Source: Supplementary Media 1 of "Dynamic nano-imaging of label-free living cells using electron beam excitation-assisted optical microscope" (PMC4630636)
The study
The authors image unstained cells with an electron beam excitation-assisted optical (EXA) microscope. A focused electron beam scans a thin Zn2SiO4 film and excites a nano-scale spot of cathodoluminescence, which illuminates cells cultured on the Si3N4 substrate. They test the method on fixed cells, living cells and gold nano-particles.

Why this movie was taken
It is the living-cell time-lapse. The cells are unstained MARCO cells (named for macrophage receptor with collagenous structure; species and parent line not stated), in PBS. There is no dye or reporter: grey-level contrast comes from scattering or absorption of the light, and only the region near the substrate is imaged. The paper says nuclei and granules appear as bright spots. Single greyscale panel; triangles labelled "Nucleus" mark nuclei, and a circle drawn in later frames marks a region of granules. Recorded at 1 frame per second, 5 kV, 1 nA; the printed clock runs from 0 to 500 s, so the 301 file frames need not match the recorded frames one to one. Scale bar 2 µm.

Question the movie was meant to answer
Can nuclei and granules be followed over time in an unlabelled living cell, and do their position, visibility or distribution change?

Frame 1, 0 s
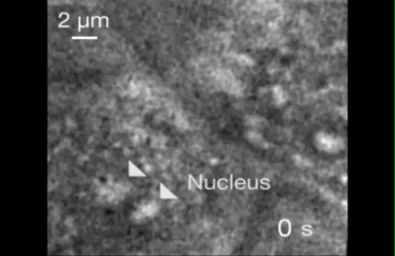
These are living, unstained MARCO cells seen through the thin layer resting on the substrate, where nuclei, granules and cytoplasm differ in how strongly they scatter or absorb light. MARCO is a scavenger receptor through which macrophages bind particles for uptake. If these cells have that capacity, some granules are probably endosomes or lysosomes, but nothing here identifies them. In living cells generally, motors carry such organelles along the cytoskeleton between pauses and random jostling, while the larger nucleus is held more firmly by its cytoskeletal links. The recording asks whether both can be followed for 500 s without a label, in cells kept in nutrient-free PBS.

At the start, the cytoplasm is densely textured, with bright spots from below a micrometre upward. The triangles mark two neighbouring bright patches as nuclei, each only about 2–3 µm across. That is small for a whole mammalian nucleus, so they may be the parts lying closest to the substrate, or dense regions within nuclei. A compact bright body of about 2 µm, in the cytoplasm far from them, could be a large granule or vesicle. A darker diagonal band might be a cell border or thinner cytoplasm. One frame cannot yet show whether anything moves.

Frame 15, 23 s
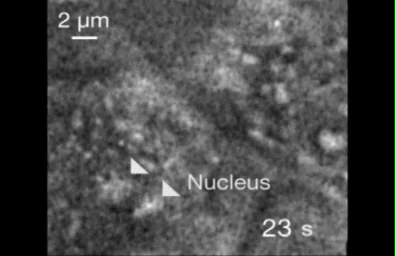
Over these 23 s the nuclei stay in place, while the finer cytoplasm around them rearranges. Both marked patches keep their size and spacing and shift only about 0.3 µm. Much of that is shared by the large bright body and other granules across the field, so slow drift of the cells or stage explains it better than nuclear migration. The small dark spot on the edge of one patch stays with it for most of the interval, suggesting a structure attached to or lying against the nucleus.

Small granules change more. Several in the cytoplasm beside the nuclei become distinct, a short streak forms near the second nucleus, and in the neighbouring granule-rich region an elongated patch resolves into a compact granule. No granule makes a clear long run. Probably they jostle within a crowded cytoplasm and move slightly toward or away from the substrate, which would alter their brightness; scan noise may contribute to the faintest changes.

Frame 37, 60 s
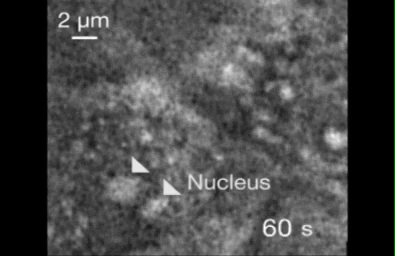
The cell is remodelling its cytoplasm near the substrate while the nuclei keep their arrangement. Both nuclei move about 0.5 µm in the same direction as the granules and the large bright body. The large body moves a little less, so drift plus slight flow or stretching of the cell is likelier than independent nuclear movement. The first nucleus looks rounder and more even by 60 s, and its dark spot is still at its edge, which strengthens the case for an attached structure.

The streak near the second nucleus lengthens to about 1.5 µm by 35 s, persists to 48 s, then fades by 53 s, leaving only separate spots nearby. It lasts too long to be scan noise. It could be a mitochondrion or membrane tubule that left the thin imaged layer, or a row of granules that dispersed. In the neighbouring granule-rich region, one small granule fades late while an elongated one becomes compact, probably by reorienting or changing height. Again no granule makes a clear directed run.

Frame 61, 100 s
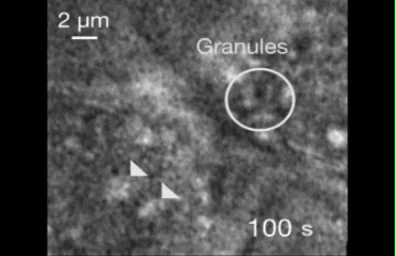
The nuclear region begins to slip relative to the rest of the cell near the substrate. The large bright body and outlying granules keep moving about 0.2 µm in the earlier shared direction, but the first nucleus almost stops and the second turns back about 0.3 µm. Drift alone, which I favoured earlier, would carry them together; slow cytoplasmic flow or local deformation of the cell probably contributes. Both nuclei also become patchier and a little fainter, especially late, perhaps because their lower surfaces rise from the imaged layer or overlying material changes. This is no evidence of nuclear breakdown.

In the granule-rich region now circled, the elongated granule loses its tail between about 80 and 93 s and ends compact. It may be tilting, or two touching granules may be separating in height. The round granule nearby dims but stays in place, so these granules still jostle rather than travel. A narrow dark line sharpens along this region from about 80 s, possibly a membrane fold or cell border. The granules exposed beside the nuclei when the label disappears need not be new.

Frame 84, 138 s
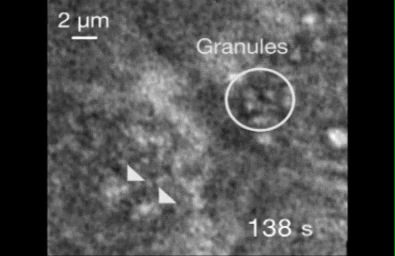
The cell keeps shifting its nuclear region relative to the rest of its contents: the second nucleus moves about 0.5 µm and the first roughly 0.2 to 0.3 µm further away from the large bright body, which hardly moves. This again fits slow flow or deformation better than drift alone. The second nucleus becomes compact and brighter from about 113 to 125 s, then dims and elongates by 138 s. Such reversible change supports small movements in height or tilt, and further weakens any idea of breakdown.

In the circled region, one granule stretches sideways near 120 s and is round again by 131 s, while another becomes distinct close by. They remain neighbours without a directed run, probably turning or bobbing in a crowded cytoplasm.

The dark line beside them fades between about 113 and 131 s, so it was more likely a transient membrane fold or gap than a fixed cell border. A dark patch about 1 µm wide beside the second nucleus also fades after 113 s, perhaps as cytoplasm settles against the substrate.

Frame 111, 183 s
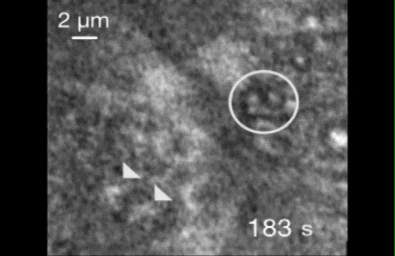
The granule-rich cytoplasm shifts as a unit while the second nucleus slides the other way. The circled granules move about 0.3–0.4 µm, and granules farther from the nuclei move similarly. The second nucleus goes about 0.3 µm in roughly the opposite sense, the first hardly shifts, and the large bright body moves only about 0.1 µm, so granules and nuclei end farther apart. Because the granules keep their arrangement, they are probably carried by slow flow or deformation of a shared cytoskeletal mesh, perhaps plus some drift, rather than each being hauled by motors.

Within the circle, two adjoining granules merge visually near 160 s and separate again by 183 s, while a neighbour elongates near 168 s and then rounds up. This favours tilting or bobbing over fusion. Just outside it, a compact granule fades and spreads from about 160 s, probably leaving the imaged layer.

The first nucleus ends compact, the second dimmer, again suggesting independent height changes. A curved streak sharpens beside the second nucleus from about 160 s, possibly a mitochondrion, membrane fold or aligned granules.

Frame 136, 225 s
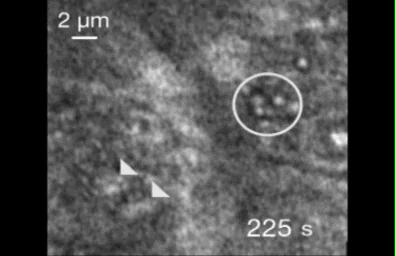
The cell's nuclear region and its granule-rich cytoplasm keep moving in opposite directions, and both nuclei now take part. They shift about 0.3–0.4 µm away from the granules, while the circled granules and a neighbour outside the circle move about 0.3–0.4 µm the other way. The large bright body scarcely moves. Stage drift cannot produce opposing movements, so the cell is probably spreading, deforming or flowing near the substrate. The granules keep their arrangement, again suggesting they are carried together.

Within the circle, blurred and joined granules resolve into about five compact spots, mostly after 211 s, as the dark bar among them disappears. The outside neighbour sharpens too, so this cytoplasm probably settled closer to the substrate, though better focus could contribute.

The first nucleus looks curved at 196 s, compact by 203 s and fainter by 225 s, fitting reversible tilt. The curved streak beside the second nucleus fades, making it a passing structure. Long dark lines sharpen beyond the circle, possibly membrane folds or a cell edge under tension.

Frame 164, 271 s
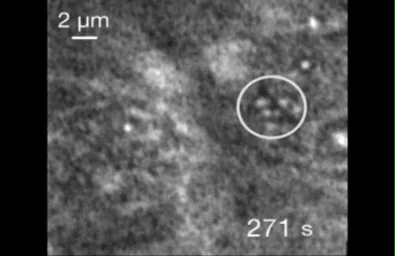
The cell keeps pulling or flowing apart near the substrate. The circled granules and their outside neighbour move another 0.3–0.5 µm away from the nuclei, while the nuclei shift about 0.2 µm and a granule beside them about 0.6 µm roughly the other way. The large bright body moves hardly at all. The circled granules keep much of their pattern, so their cytoplasm is still probably carried together. Within it, the stacked pair joins into a bent shape at 233–248 s and then separates, suggesting small local rearrangement rather than fusion.

The granule near the nuclei slides at roughly 14 nm/s while elongated, then becomes a bright, compact spot between 263 and 271 s. It probably approached the substrate or turned; arrival of another granule is possible. That pace is close to the roughly 10 nm/s of lamellar actin flow in other epithelial cells (PMC3410878), so flow could carry it.

The second nucleus fades to a thin streak as the cytoplasm beyond it darkens into a distinct zone, fitting local loss of contact with the imaged layer. The first stays recognisable. The long dark lines largely fade, making transient folds likelier than a stable cell edge.

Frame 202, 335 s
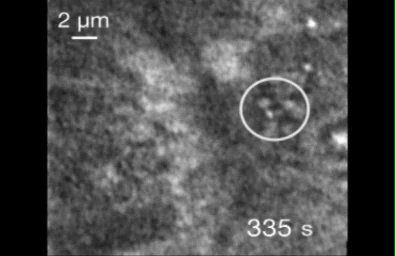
The second nucleus loses visibility while the first remains, so the cell is probably losing close contact with the substrate unevenly around its nuclei. The second thins out and cannot be picked out securely after about 310–325 s. The first is still a recognisable patch at 335 s, having moved about 0.4 µm further from the circled granules. The granule that brightened by 271 s is brightest near 275 s, still compact near 282 s, then dims, creeps about 0.4 µm the same way as the nucleus and spreads into a short streak before it is lost near 320 s. It therefore probably touched the imaged layer briefly or turned. Another granule nearby stays compact until about 313 s, then spreads by 335 s into a band about 2 µm long, through tilting, defocus or overlap with neighbours.

The circled granules remain distinct, which argues against focus loss across the whole field. Most creep about 0.2–0.3 µm further from the nuclei, more slowly than before, while the outermost ones blur together. Their neighbour outside the circle moves the same way but dims from about 293 s, so this cytoplasm still travels as a loosely coupled unit.

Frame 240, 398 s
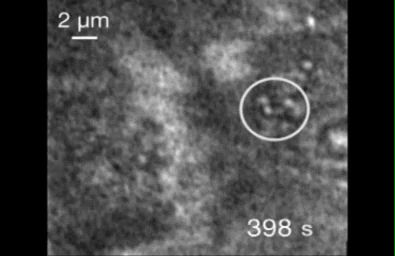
The granule-rich cytoplasm stops moving away from the nuclei and turns back. The circled granules and their outside neighbour creep about 0.1 µm in the old direction until about 360 s, then return about 0.2 µm by 398 s, and a more distant granule shifts similarly. The large bright body moves only about 0.1 µm. At roughly 6 nm/s, the return is far slower than the 0.6 µm/s typical of lysosome runs in other cells (PMC3908945), so relaxing cortical flow or deformation is likelier, though some drift may contribute. Two circled granules look linked from about 388 s, probably through overlap.

Around the nuclei, motion continues as before. The first nucleus, fainter but recognisable, moves about 0.4 µm further from the circled granules; the second cannot be identified. A small granule becomes distinct near 372 s and stays so, sliding about 0.4 µm away from the circled granules by 398 s, at roughly 14 nm/s. The 2 µm band shortens to a compact spot by 357 s, broadens by 377 s and dissolves by 398 s, which favours tilting or height change over dispersal. The bright body dims slightly as the dark halo and ring around it become more conspicuous, probably interference as its height changes.

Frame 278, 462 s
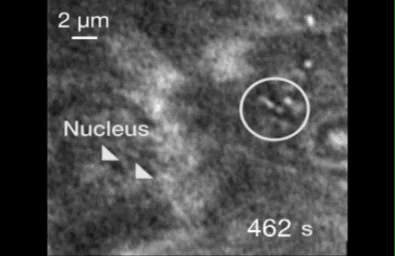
The cell still draws its nuclear region away from the granule-rich cytoplasm. The small granule beside the nuclei stays distinct from 398 to about 452 s, slides about 0.9 µm further from the circled granules by 462 s, and by then is faint. The authors' reinstated nuclear markers shift by a similar 0.7–0.8 µm. The first nucleus is now at most a faint, diffuse patch and the second cannot be recognised, so the granule is the clearest independent evidence. At about 14 nm/s, its steady movement is close to lamellar actin flow in other epithelial cells (about 10 nm/s; PMC3410878), so slow flow or deformation remains likelier than a motor-driven run. Its fading probably means it is leaving the imaged layer.

The circled granules move less but rearrange among themselves. From about 430 s a spot becomes distinct between the two linked pairs, and by 462 s the near pair has turned into a slanted chain. A granule could have slid out of that pair or approached the substrate from above. The neighbour outside the circle sharpens almost in place after 430 s, so this cytoplasm may have settled closer to the substrate. Fine lines sharpen beyond the circle too, perhaps renewed membrane folds.

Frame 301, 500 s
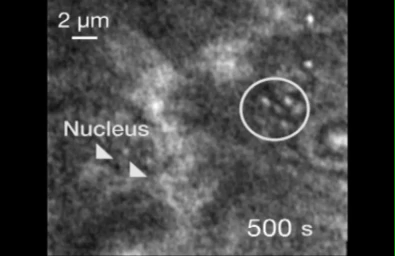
The cell ends the recording with its granules still turning or changing height near the substrate, and with movement confined to the nuclear side. Within the circle, the slanted chain shortens to one compact granule by 500 s, probably by tilting or because one member left the imaged layer. The spot beside it and another granule below stay distinct. The brightest circled granule and the neighbour outside barely move, so the slow flow seems to have paused in this region.

Near the nuclei, a small granule, faint since 462 s, becomes distinct again at about 497 s some 0.5 µm farther from the circle. It is probably the one followed before, returned to the imaged layer. Its shift matches the 0.4–0.5 µm shift of the authors' markers, so part of the nuclear side probably still moves away. The brightest cytoplasmic spot nearby moves only about 0.1 µm, so that motion is not shared by all of it. The first nucleus is at most a faint patch and the second is not recognisable. A thin streak beside the second marker is clear to 493 s and broken at 500 s, perhaps a fold relaxing, though frame averaging may contribute.

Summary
In these unstained cells, nuclei and granules are visible only where they lie close enough to the substrate to scatter or absorb its light, so small height changes can alter them as much as sideways motion. From 0 to 60 s almost everything shifted together, as drift would do, while finer cytoplasm around the nuclei rearranged, including a streak that broke up by 53 s. From 60–100 s the second nucleus turned back while other contents moved on. Between 138 and 271 s the granule-rich cytoplasm shifted largely as a unit and the nuclear side moved roughly the other way, so the two slid past each other and ended about 1.4 µm farther apart than at 100 s. Stage drift cannot produce such opposing movement, so slow flow or deformation of the cell is likelier. The second nucleus was lost by about 325 s, while the first stayed recognisable, though fainter, to about 400 s. The circled granules slowed after 271 s, turned back about 0.2 µm from about 360 s and were nearly still at the end. Two small granules on the nuclear side slid steadily at about 14 nm/s, one before 271 s and one from 372 s. Throughout, granules blurred, joined visually and separated, probably by tilting or changing height. No clear motor-driven run or fusion was seen, and the granules remain unidentified.

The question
The movie answers it partly. Granules can be followed as a group: the circled set is diffuse at 100 s, resolves into about five spots at 225 s, and is still recognisable at 335 and 500 s, roughly 1.4 µm from its 100 s position. Individual spots fade, appear or overlap, so identities are not always secure. Both nuclei are traceable to about 300 s and the first to about 400 s; after that their positions rest mainly on the authors' markers. Position, visibility and local distribution all change, but loss of visibility does not show that a structure has disappeared.

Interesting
First, the granules and nuclear region moved in opposite directions at 138–271 s, and the granules later turned back and nearly stopped while a small granule on the nuclear side kept going. The speeds, a few to about 15 nm/s, are near lamellar actin flow in other epithelial cells (about 10 nm/s; PMC3410878) and far below lysosome runs (about 0.6 µm/s; PMC3908945). Cortical tension or spreading could do this. I am fairly confident of the relative motion, less of its cause. Fixed beads on the film, with actomyosin and microtubule inhibitors, would test it.

Second, the second nucleus faded while circled granules stayed sharp, and the cytoplasm beyond it darkened into a distinct zone between about 183 and 271 s. The cell may have lifted locally, but overlying changes, PBS stress or beam exposure could contribute. Confidence in the lifting is moderate to low. Simultaneous confocal imaging of a nuclear dye and membrane, plus lower-dose and full-medium controls, would separate these.

Third, the large bright body stayed within about 0.3 µm after 100 s, and the dark halo and ring around it strengthened gradually after about 225 s. It could be an anchored vesicle, an engulfed particle or external debris changing height. The rings are clear, but its identity is very uncertain, and the edge of the field cuts it from about 60 s. Membrane and lysosome dyes, followed by correlative electron microscopy, could identify it.

